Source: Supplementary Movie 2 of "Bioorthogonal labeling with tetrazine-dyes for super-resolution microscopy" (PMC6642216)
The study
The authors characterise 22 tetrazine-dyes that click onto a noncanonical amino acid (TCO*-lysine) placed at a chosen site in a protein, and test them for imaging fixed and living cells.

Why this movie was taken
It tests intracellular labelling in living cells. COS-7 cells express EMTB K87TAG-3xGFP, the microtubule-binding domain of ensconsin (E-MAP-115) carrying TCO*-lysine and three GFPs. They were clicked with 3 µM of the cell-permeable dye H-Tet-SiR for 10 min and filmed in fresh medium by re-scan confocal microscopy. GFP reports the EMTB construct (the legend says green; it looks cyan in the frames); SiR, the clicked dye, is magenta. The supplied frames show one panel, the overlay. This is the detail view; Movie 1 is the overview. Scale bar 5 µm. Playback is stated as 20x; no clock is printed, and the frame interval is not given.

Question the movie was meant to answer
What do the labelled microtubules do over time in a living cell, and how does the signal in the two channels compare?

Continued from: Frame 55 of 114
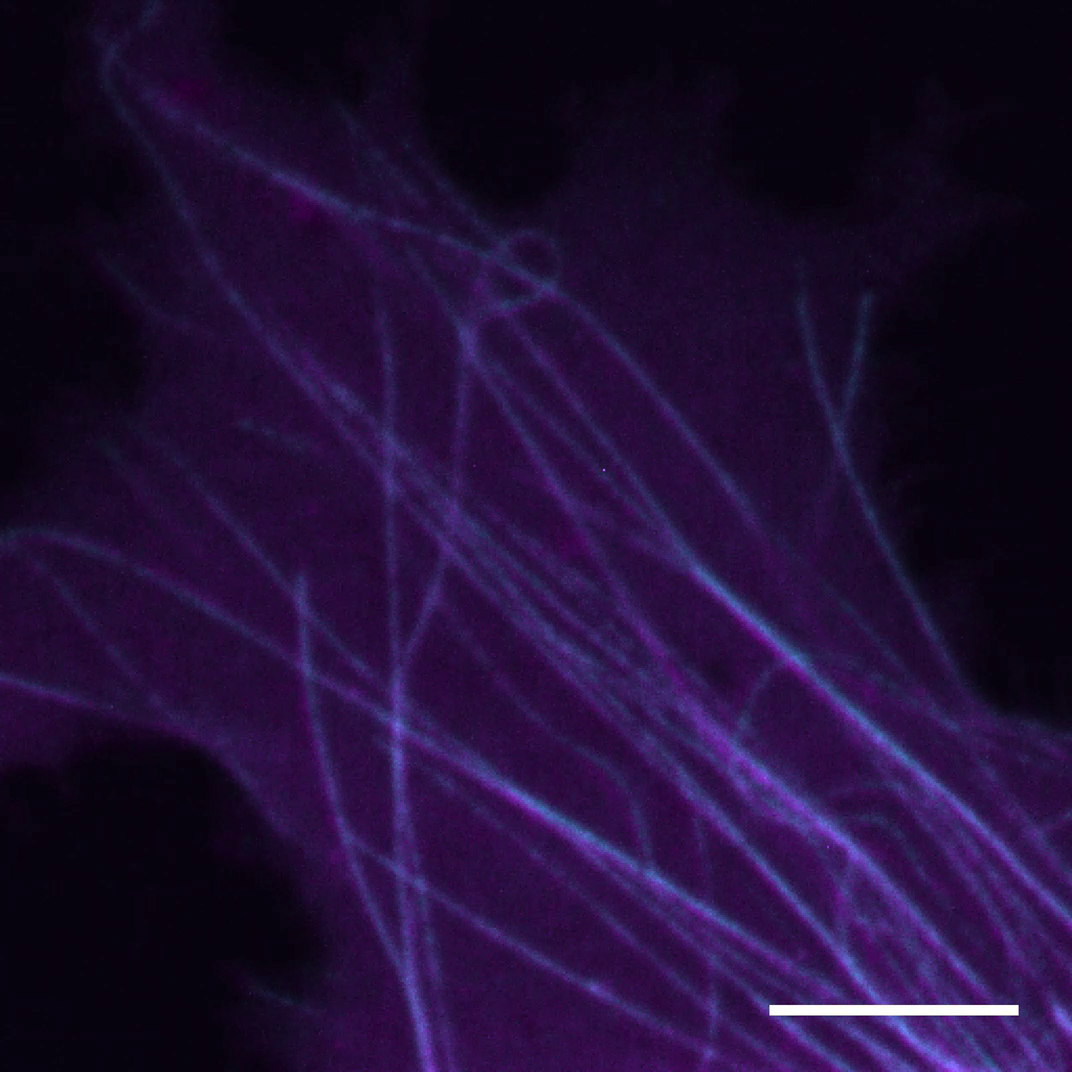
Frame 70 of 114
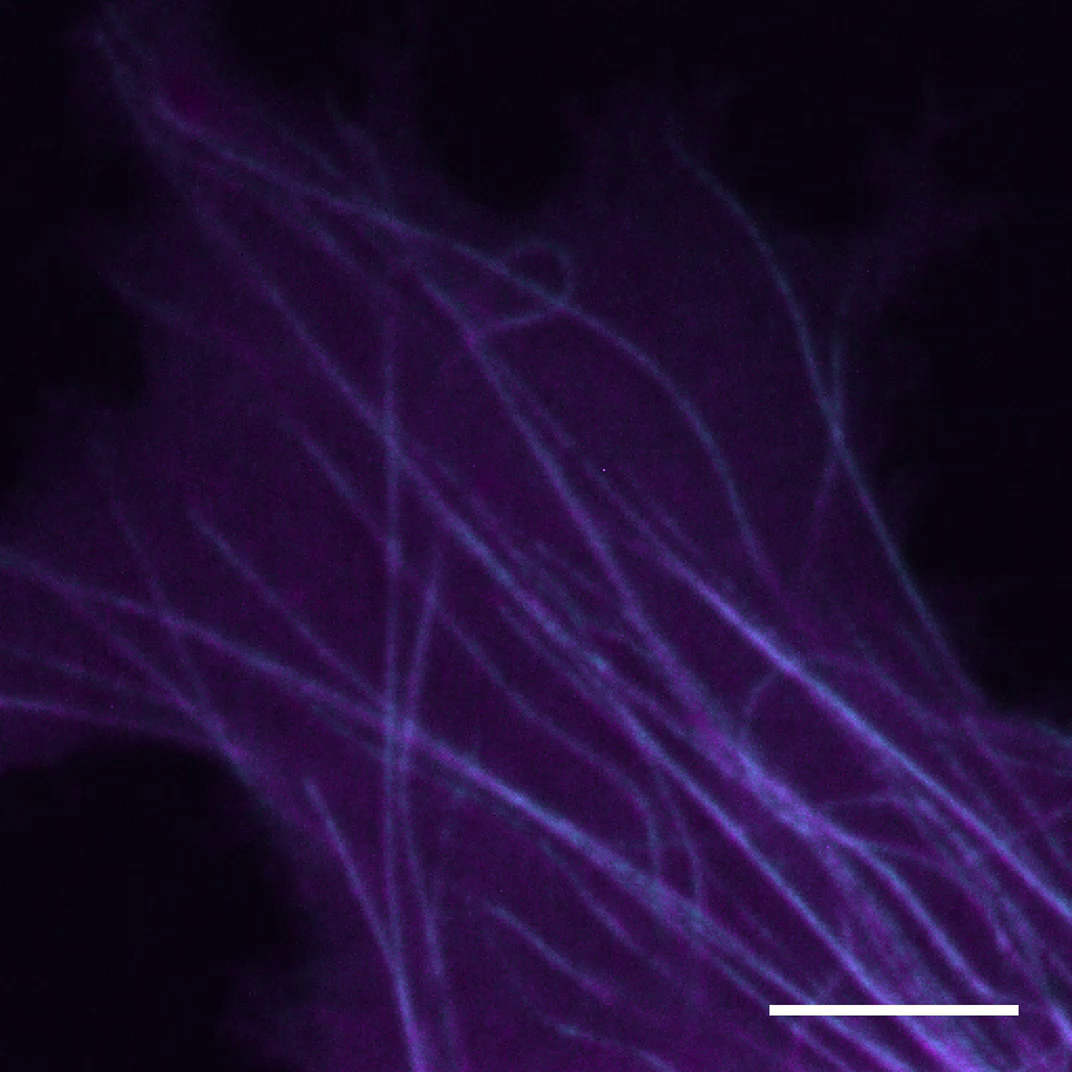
Growth, catastrophe and rescue keep remodelling the network filament by filament. On the outer flank, the regrown microtubule gains nearly another 4 µm over successive frames and curves along the margin, which fits a plus end deflected by the cortex. EMTB decorates this new stretch promptly, probably drawn from its soluble pool. Its neighbour loses almost 2 µm by frame 59, holds for several frames, then regrows about as far by frame 70, which fits catastrophe, pause and rescue.

On the opposite flank, a microtubule first buckles into a hook, then loses its bent end and straightens, ending up about 4 µm shorter. Compression may have bent it before catastrophe, or the bent end may have broken off. In the interior, another filament abruptly loses about 3 µm, then its end holds. Beneath the older loop, a wavy microtubule loses nearly 5 µm of its upper stretch by about frame 67; shortening, severing or loss of focus could explain this, and the loop outlasts it, flattening and rounding again.

The SiR-only spot near the upper edge reverses, moving almost 2 µm toward the cell body by frame 59 and probably 6 µm by frame 63, as expected of cargo carried both ways by motors. SiR and GFP keep marking the same filaments.

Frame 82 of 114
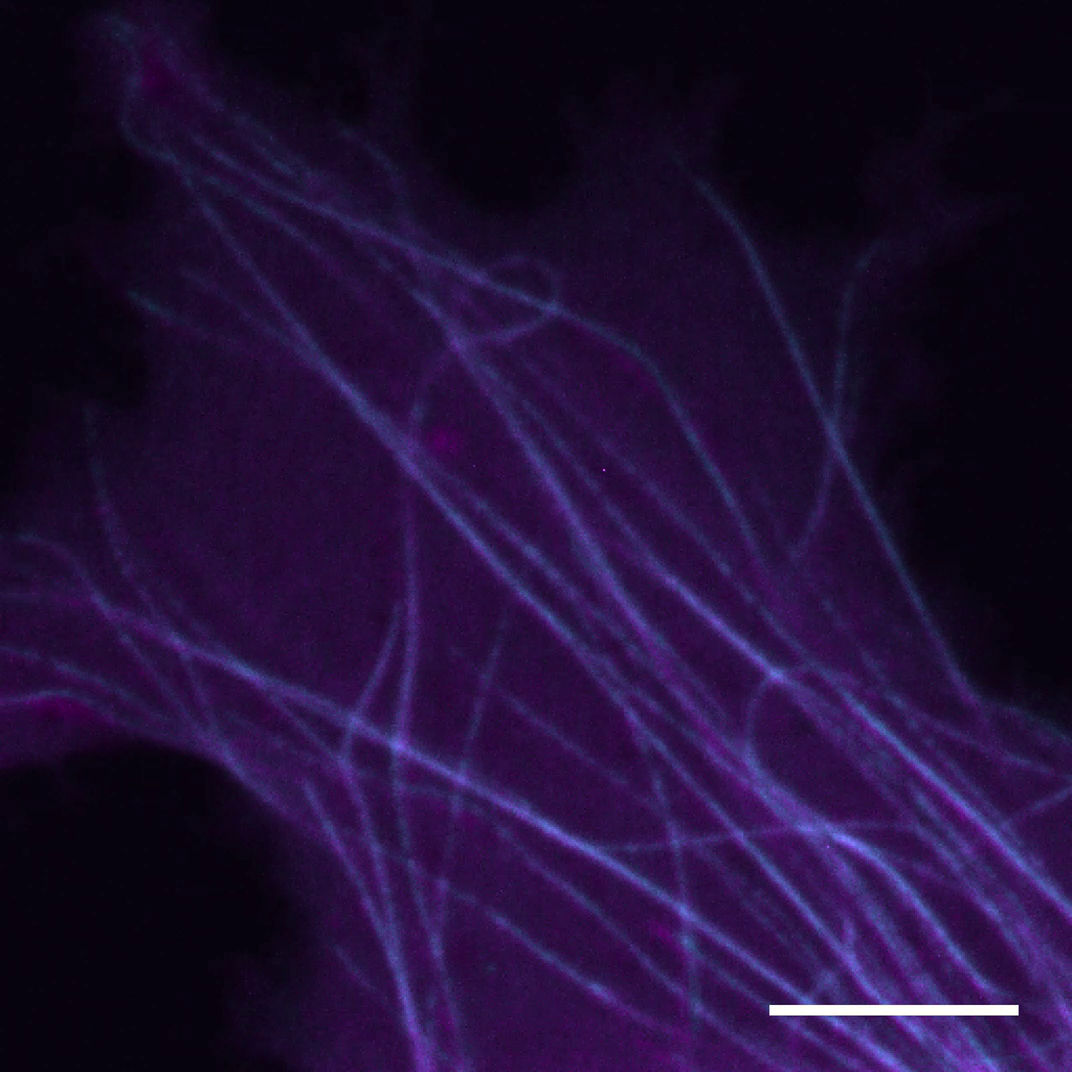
Two side-by-side microtubules in the interior exchange reach. The longer one's end retreats steadily from frame 76, losing about 6 µm, as expected after catastrophe, while its partner extends beyond it by nearly 3 µm and the pair bows sideways. They run close together, so their identities are probable rather than certain. Nearby, another filament grows roughly 3 µm across the thick bundle, whereas an interior diagonal one shortens early and is lost. Neighbours sharing the same cytoplasm thus differ in state, which argues for control at each plus end.

A thin microtubule also spans the bundles crosswise from about frame 76. It appears within a few frames, so sliding or a focus shift may have helped growth. In the protrusion a filament ends up hooked, probably compressed against the narrow tip; both loops persist.

SiR and GFP share the new stretches. An SiR-only spot stays put beside a bundle from frame 76 on. GFP falls to background inside it, leaving a dark round hole in the soluble EMTB, so it is probably a paused vesicle or other organelle; a dye aggregate of that size is less likely but not excluded.

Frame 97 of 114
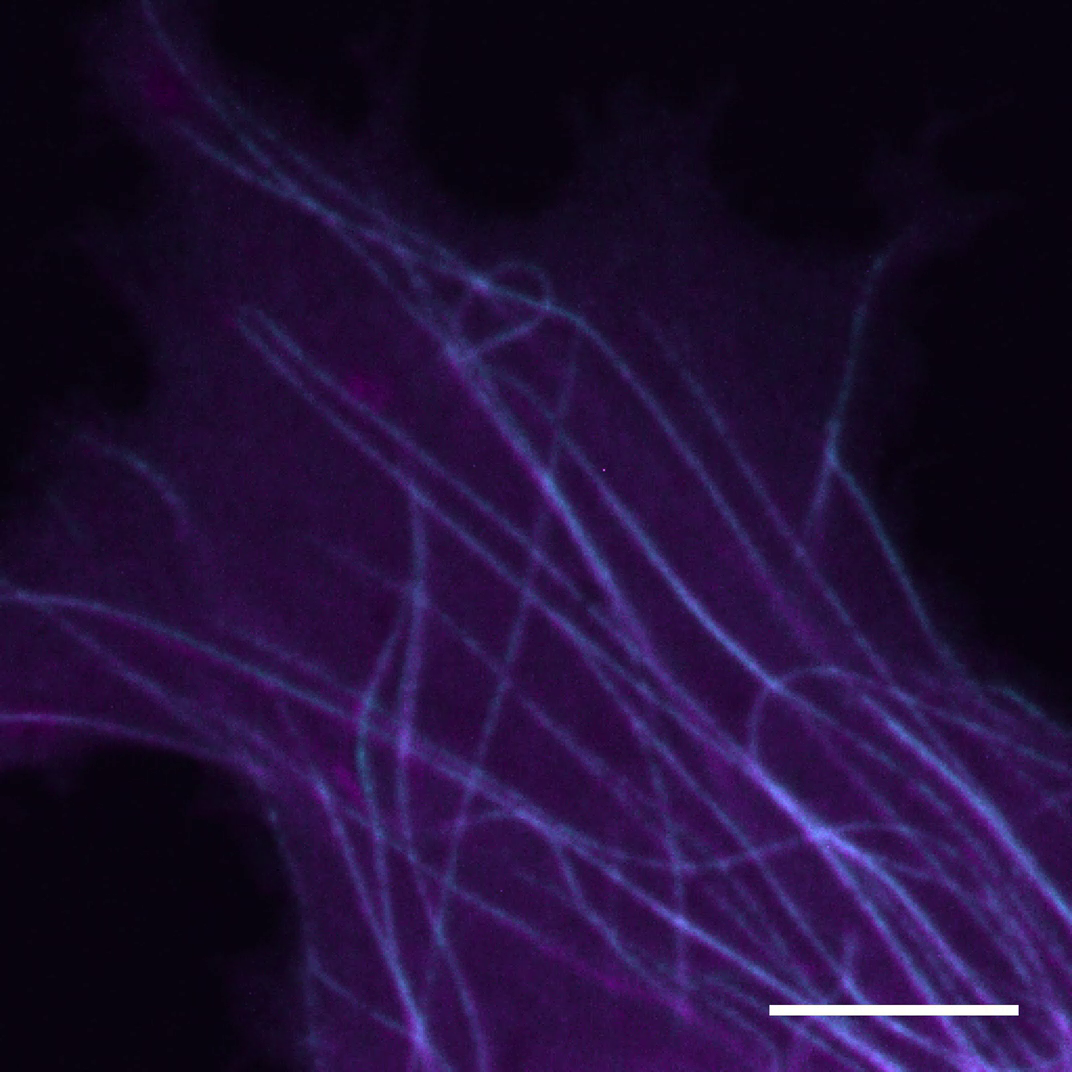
Microtubules probing the margin are being turned back. On the outer flank, the long microtubule first grows about 1 µm farther, hooks at the cell edge by frame 89, stays hooked to frame 92, then loses roughly 8 µm by frame 97, fastest at the start. Beside it, a neighbour curving along the same edge extends until frame 90 and then drops back about 1.5 µm. Slow growth, bending at the margin and rapid loss fit catastrophe promoted by compression; physical barriers can promote catastrophe [PMC5079405], though this movie shows only the sequence. In the interior, the filament that ran to the protrusion loses its connection, and its end later withdraws another 2–3 µm. A near-vertical neighbour reaches 5–6 µm farther by frame 97, mostly late, so sliding or refocusing may have added to growth.

The crosswise microtubule buckles from nearly straight into a wave, as expected of a rod compressed within a crowded network. Near the opposite margin, a curved piece is left isolated, perhaps by severing or loss of focus.

The SiR-only spot moves almost 2 µm along its bundle in frames 84–91, then halts, as a vesicle carried by motors would. On filaments, SiR and GFP still coincide; where the flank end retreats, SiR reaches slightly farther out, as expected if it is recorded first.

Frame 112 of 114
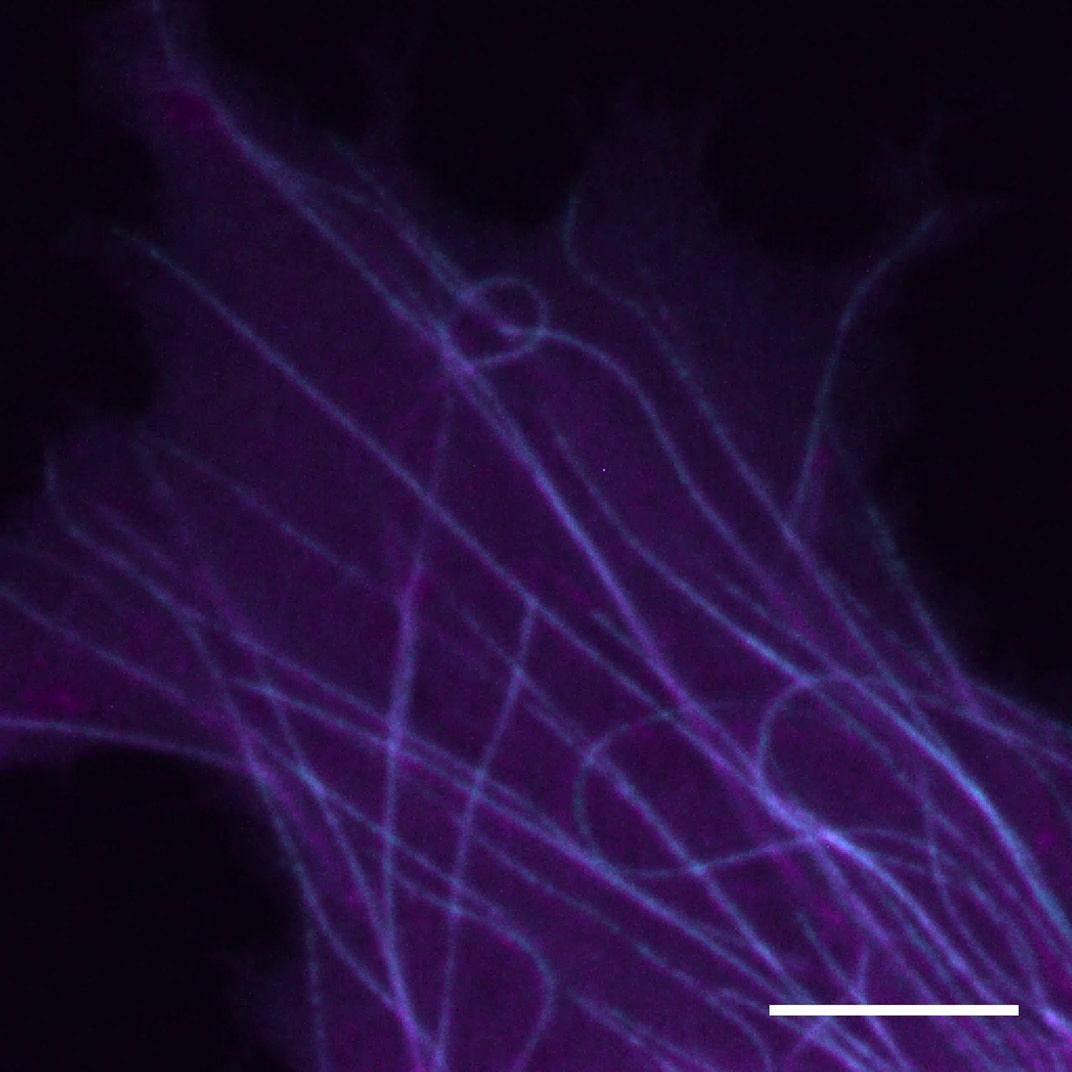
Dynamic instability continues to the end, with one microtubule passing through a full growth and collapse. The near-vertical filament that had reached outward by frame 97 gains another 4 µm or so by frames 105–107, then its end retreats nearly 10 µm by frame 112. Slow gain and fast, stepwise loss fit catastrophe, and its earlier reach was probably mostly growth. On the outer flank, the microtubule that had collapsed from the margin loses another 4 µm by frame 101; a filament then regrows about 5 µm along the same track by frame 112, a probable rescue. Another flank filament gains roughly 3 µm and bends at the edge.

The crosswise microtubule loses its left stretch by frame 102; by frame 105 a hairpin joins it, then opens into a loop about 3 µm tall. Motors or growth against neighbours may have turned its end back, though a second filament could contribute. The older loop becomes nearly circular.

One of the interior pair extends about 3 µm toward the margin, mainly after frame 102, while its partner is lost. From frame 108 the SiR-only spot runs about 4 µm along that lengthened microtubule toward the cell body, so it moves along the tracks themselves. SiR and GFP coincide on the new stretches and the loop, so the clicked probe still reports EMTB on microtubules that keep turning over.

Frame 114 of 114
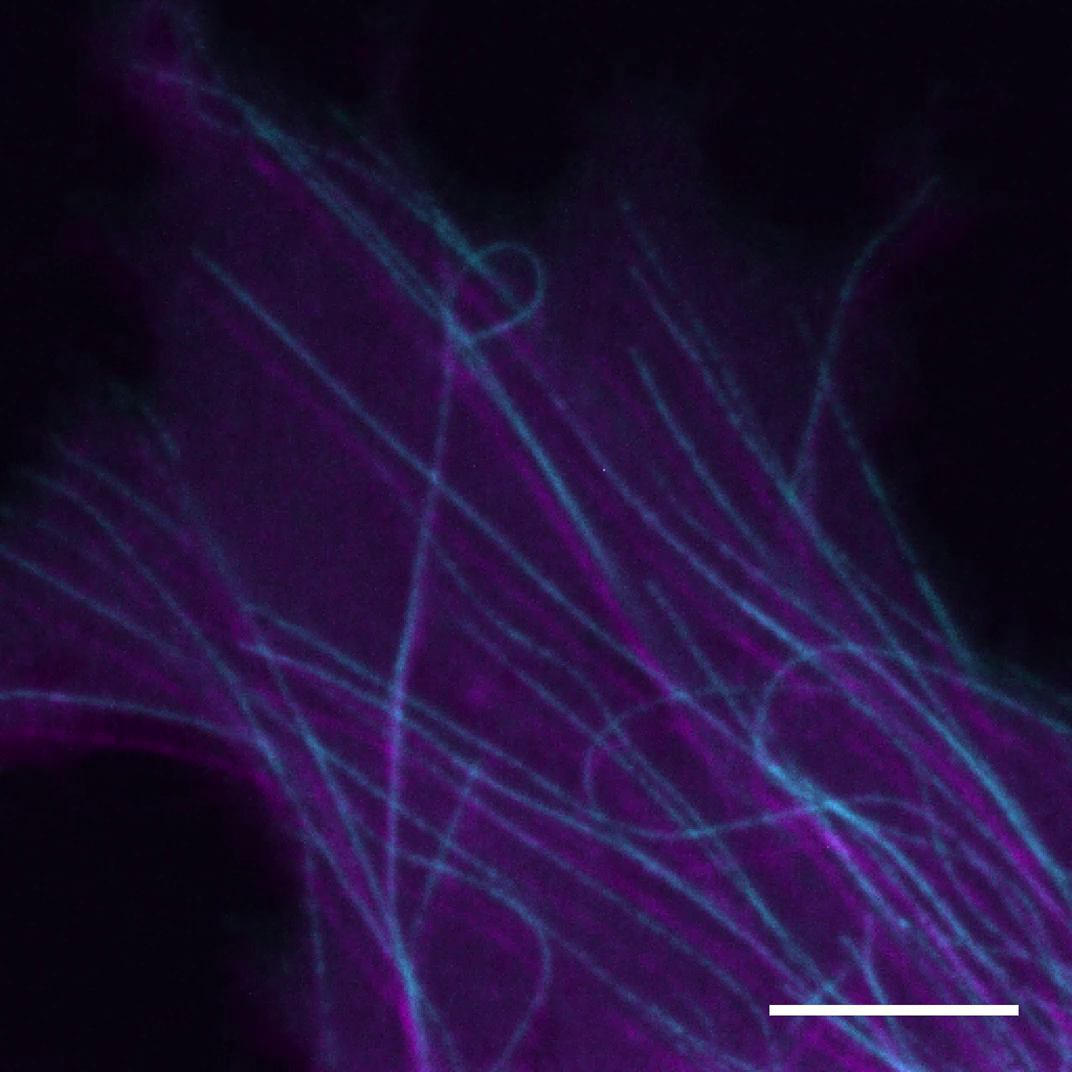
Three microtubules are depolymerising independently as the movie ends. The near-vertical filament continues the collapse begun after frame 107: its end retreats roughly 2 µm in each of the last two frames, consistent with continued shortening without rescue. A curved filament that reached the older loop loses about 3 µm, and the long one reaching toward the opposite margin withdraws about 2 µm. All three loops persist, including the one that formed on the crosswise microtubule, so their strongly bent lattices outlast neighbouring straight filaments.

In the final frame SiR and GFP separate almost everywhere by about 0.7 µm. The whole GFP pattern, cell edge included, has jumped, while SiR stays where it was in frame 113, so the sample or stage probably moved between exposures, with SiR recorded first. That fits the smaller SiR lag at moving filaments and retreating ends earlier. Dye detachment would not displace a whole filament pattern, and frame 113 still shows close overlap. Over the movie, then, clicked EMTB tracks microtubules through growth, bending and collapse.

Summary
COS-7 microtubules grow, shorten and bend within a crowded network, while EMTB binds along their lattice and reports whole filaments through GFP and clicked SiR. Times are frame numbers, because the interval is unknown. At frame 1, long, nearly parallel filaments run into a narrow protrusion, and one forms a loop about 2 µm across. Ends retreat progressively by 3–8 µm in frames 15–29, consistent with catastrophe, even inside bundles. A second loop appears beside the central bundle by frame 21, and that bundle opens by frame 29. Outer-flank microtubules trade growth and shortening through frames 29–70, with probable rescues by frames 55 and 70. One hooks at the margin in frames 89–92, loses about 8 µm by frame 97 and 4 µm more by frame 101; a filament regrows along its track by frame 112. An interior filament grows until frames 105–107, then collapses through frame 114. Motors, actin flow and growth against obstacles probably supply the bending forces. Neighbouring ends often behave oppositely, which argues against a single cell-wide switch, and both loops persist, joined by a third from frame 105.

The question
The movie answers it largely. Labelled microtubules clearly keep growing, shortening, buckling and straightening (frames 15–29, 40–70, 82–112), although some disappearances could be loss of focus. SiR and GFP mark the same filaments through these changes, including newly grown stretches (frames 70 and 112), so clicked EMTB still binds dynamic lattice. Two kinds of mismatch remain. SiR runs slightly behind GFP on moving filaments and lies farther out at retreating ends, because it is probably recorded first; the 0.7 µm jump in frame 114 shows the same order. SiR also shows more cytoplasmic haze, and spots from which GFP is excluded (frames 29–40, 55–112), so its signal is less specific. In the companion overview movie SiR also marks round bodies inside the nucleus that lack GFP, as expected of amino acid bound to suppressor tRNA or its synthetase, which causes nucleolar background in such labelling [PMC5215487]. Filament signal in both channels lasts to the end. Without an unlabelled control or a known interval, the movie cannot show normal growth rates, labelling efficiency or true photostability.

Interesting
1. Tightly curved microtubules persist while straighter neighbours collapse. The older loop remains from frames 1 to 114, despite tightening to about 1 µm at frame 55. Attachments, lattice modification or excess EMTB could stabilise it; this domain does stabilise the lattice along protofilaments in vitro [PMC10908866]. I am confident it persists, but unsure why. Vary EMTB expression, and stain the same loops for acetylated tubulin.

2. Growth into the margin precedes rapid shortening (frames 82–97). Compression at the cortex could promote catastrophe, as physical barriers can [PMC5079405], but this is essentially one clear sequence, so confidence is moderate to low. Track plus ends with EB3 and compare catastrophe frequency at hooked, straight and interior ends, including cells confined on micropatterns.

3. SiR-only spots exclude GFP and move both ways: over 7 µm toward the protrusion (frames 29–40), probably 6 µm back (55–63), and 4 µm along a single microtubule toward the cell body (108–112). The exclusion and the runs make vesicles or other organelles more likely than dye aggregates, and opposing motors the likely carriers; whether they are endolysosomes or lipid droplets is a guess. One passes the older loop just as it pinches, so cargo may help bend microtubules. Co-image LAMP1 and a lipid dye, include dye-treated cells lacking TCO*-lysine, and depolymerise microtubules with nocodazole.

